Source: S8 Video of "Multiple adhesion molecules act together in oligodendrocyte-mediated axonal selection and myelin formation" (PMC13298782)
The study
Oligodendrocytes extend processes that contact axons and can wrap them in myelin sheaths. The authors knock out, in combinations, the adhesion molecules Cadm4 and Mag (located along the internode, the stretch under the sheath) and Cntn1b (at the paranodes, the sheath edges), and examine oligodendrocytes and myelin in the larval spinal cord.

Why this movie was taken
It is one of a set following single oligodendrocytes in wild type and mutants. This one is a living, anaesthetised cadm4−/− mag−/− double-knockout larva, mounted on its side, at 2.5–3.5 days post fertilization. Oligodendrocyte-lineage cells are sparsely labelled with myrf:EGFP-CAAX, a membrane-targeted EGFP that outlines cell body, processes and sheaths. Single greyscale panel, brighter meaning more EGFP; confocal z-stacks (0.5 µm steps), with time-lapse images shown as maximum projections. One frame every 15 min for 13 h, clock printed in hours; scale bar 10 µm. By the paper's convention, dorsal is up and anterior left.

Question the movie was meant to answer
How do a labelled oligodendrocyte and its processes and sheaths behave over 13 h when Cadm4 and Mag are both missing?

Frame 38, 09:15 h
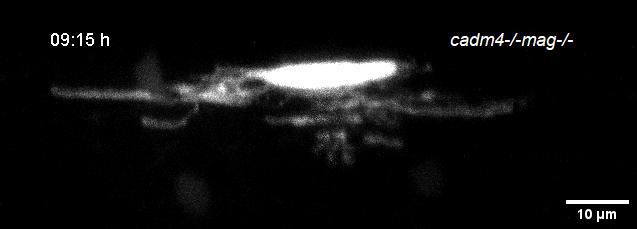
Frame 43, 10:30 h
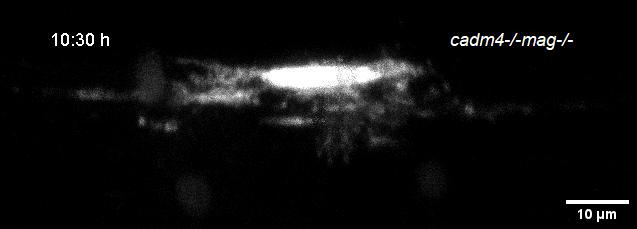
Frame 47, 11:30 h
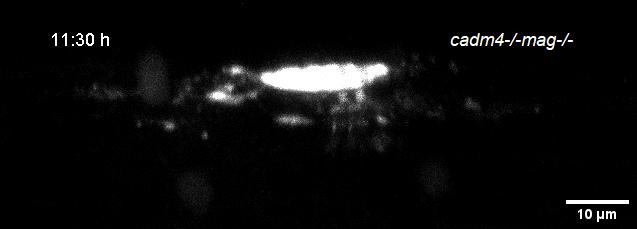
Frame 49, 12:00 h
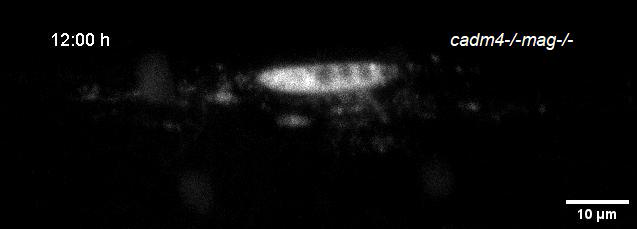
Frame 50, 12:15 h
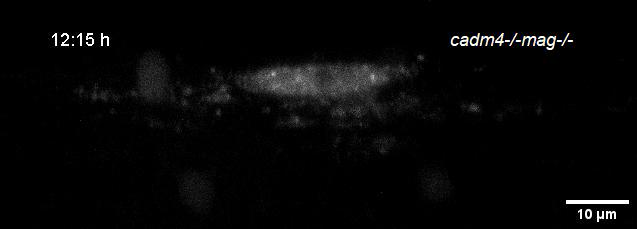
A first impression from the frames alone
The whole arbor fails at once in a cell whose sheath candidates were still lengthening. Seen: the anterior and posterior strands are even and still advancing at 09:30. By 10:00-10:30 both are patchy or beaded, the anteroventral segment breaks up, and haze surrounds both ends of the soma. No single contact slips off first. Inference: loss of internodal adhesion alone predicts asynchronous retraction of individual sheaths. A synchronous failure points instead to a cell-level event such as calcium overload, energy failure or loss of survival signalling. If it recurs in this genotype, Cadm4 and Mag may support survival of the newly myelinating cell as well as holding membrane on axons. Phototoxicity or chance remains possible, and a companion cell of the same genotype reportedly survived.

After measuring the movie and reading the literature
Growing sheaths crumble together when mutant oligodendrocyte dies
In one of the two dying cells we could watch, from a zebrafish lacking two adhesion molecules, the two longest sheath-like strands were still lengthening within about half an hour of crumbling together, some two hours before the cell body faded; the death itself is reported and counted in the source paper.

Two tests the reader's claim needs could not be run: raw z-stacks are not supplied, and this is the only double-mutant death on film. One test came out against it: the arbor does not fail all at once.

What is seen is one newly myelinating oligodendrocyte dying. By 07:00 its early arbor has thinned to two long strands, short ventral segments and a tangle at the anterior pole. Both strands are still lengthening: from 07:00 to 09:45 the anterior gains 3.5 µm and the posterior 5.4 µm. The anterior one becomes uneven at 09:45. Then both fail: of 12 bins along the two strands, 10 lose half their signal by 10:30, near and far from the soma alike, so they do not draw back. The anterior tip weakens slightly first. Remnants stay in the tracks, though the outer anterior third leaves none. Three neighbouring cells keep their brightness. The ventral sheaths and soma fail between 11:00 and 12:15.

The other death on film, a triple mutant (S9), also collapses abruptly, but after its sheaths had shrunk to stubs, and some parts go 30-60 minutes before the rest. So strands lengthening until collapse are seen in 1 of 2 deaths. Four surviving cells, including one double and one triple mutant, show no collapse.

The source paper already reports the main result: death in 14 of 25 cadm4 mag cells, 13 of 23 triple mutants, 6 of 26 cntn1b mag cells and 0 of 22 wild-type cells, with this cell in Fig 3A. Recurrence in the genotype is thus answered, and light damage alone is unlikely, although dose was not varied. That these molecules support survival is the authors' own conclusion, which they attribute to lost sheath stability.

What remains is narrow. The paper describes retraction, then fragmentation; in this cell the two longest strands did not retract. Fig 3A jumps from 05:30 to 11:00, and retraction was scored only in surviving cells. This does not refute the paper's account: many processes were lost earlier, and their loss could have triggered death hours before. The trigger is untested.

The nearest outside work, on zebrafish lacking target axons, shows an oligodendrocyte forming a sheath, breaking into debris, then losing its cytoplasm, so the order is known. I judge this an ordinary death for the genotype, with one detail worth measuring in the remaining recorded deaths.

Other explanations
1. The paper's sequence: failed or retracted sheaths cause stress (lysosomal overload or lost axonal signals), then death. For: many early processes lost over 0-7 h; 50-60% of sheaths retract in this genotype; S9 shrank to stubs before dying. Against as the immediate cause here: the two longest strands were lengthening and lost signal along their length together. S4, same genotype, has arrowheaded retractions and survived. Compatible with my explanation as upstream cause: about 50%.
2. Phototoxicity or mounting stress alone: 0/22 wild-type cells died under one stated protocol, and neighbours persisted. Laser power is not given and was not varied. Alone about 7%; as contributor in a sensitised cell about 25%.
3. Microglial attack: not labelled; a grey cell passes at 04:00-05:30, hours before. About 7%.
4. Loss of both underlying axons at once: axons not labelled. About 4%.
5. Independent retractions coinciding: against, no retraction wave. About 3%.
6. Focus, bleaching, display change: under 2%; three neighbours steady.

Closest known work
Nearest outside the source: PMC5055324 (opened). Zebrafish kbp mutants lacking reticulospinal target axons; time-lapse shows an oligodendrocyte forming a sheath, then processes disintegrating into debris before the cytoplasm disappears; 11 of 21 mutants had such deaths, 0 of 18 wild type. Same order of events and survival link. Differs: axons missing rather than adhesion molecules; no sheath growth rate or synchrony in the passages read.
PMC13298782 (source, opened): same cell, death and sudden collapse reported. Differs: describes retraction then fragmentation. Left as new: in this one cell, two strands lengthened until break-up and did not retract.
PMC8335399 (opened, review): death checkpoint in new oligodendrocytes, BAX/BAK and TFEB-PUMA; no sheath-by-sheath timing in passages read.
PMC6805957 (opened in passages): cntn1b mag and caspr mag mutants, unchanged oligodendrocyte number.
PMC10198724 (opened in passages): normal sheath turnover; no death hit.
PMC6912162 (opened in passages): Neurofascin loss; no relevant death hit.
PMC7525521 (title and abstract only): laser killing of single oligodendrocytes, then myelin breakdown.

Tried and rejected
'Whole arbor at once': half-times span 10:15 to 12:15. Retraction wave along the strands: absent. Soma shrinkage as early warning: equal in survivor S7; my earlier draft's statement that two survivors fell was wrong, it is one of four. Bead beyond the posterior tip as debris: withdrawn. Focus, bleaching, rescaling: neighbours steady. One-frame area loss: -32% at 10:15, but the largest value (-34%) is at 12:30 on a small residual area, so bin timing is the better measure. Beading measure depends on threshold.

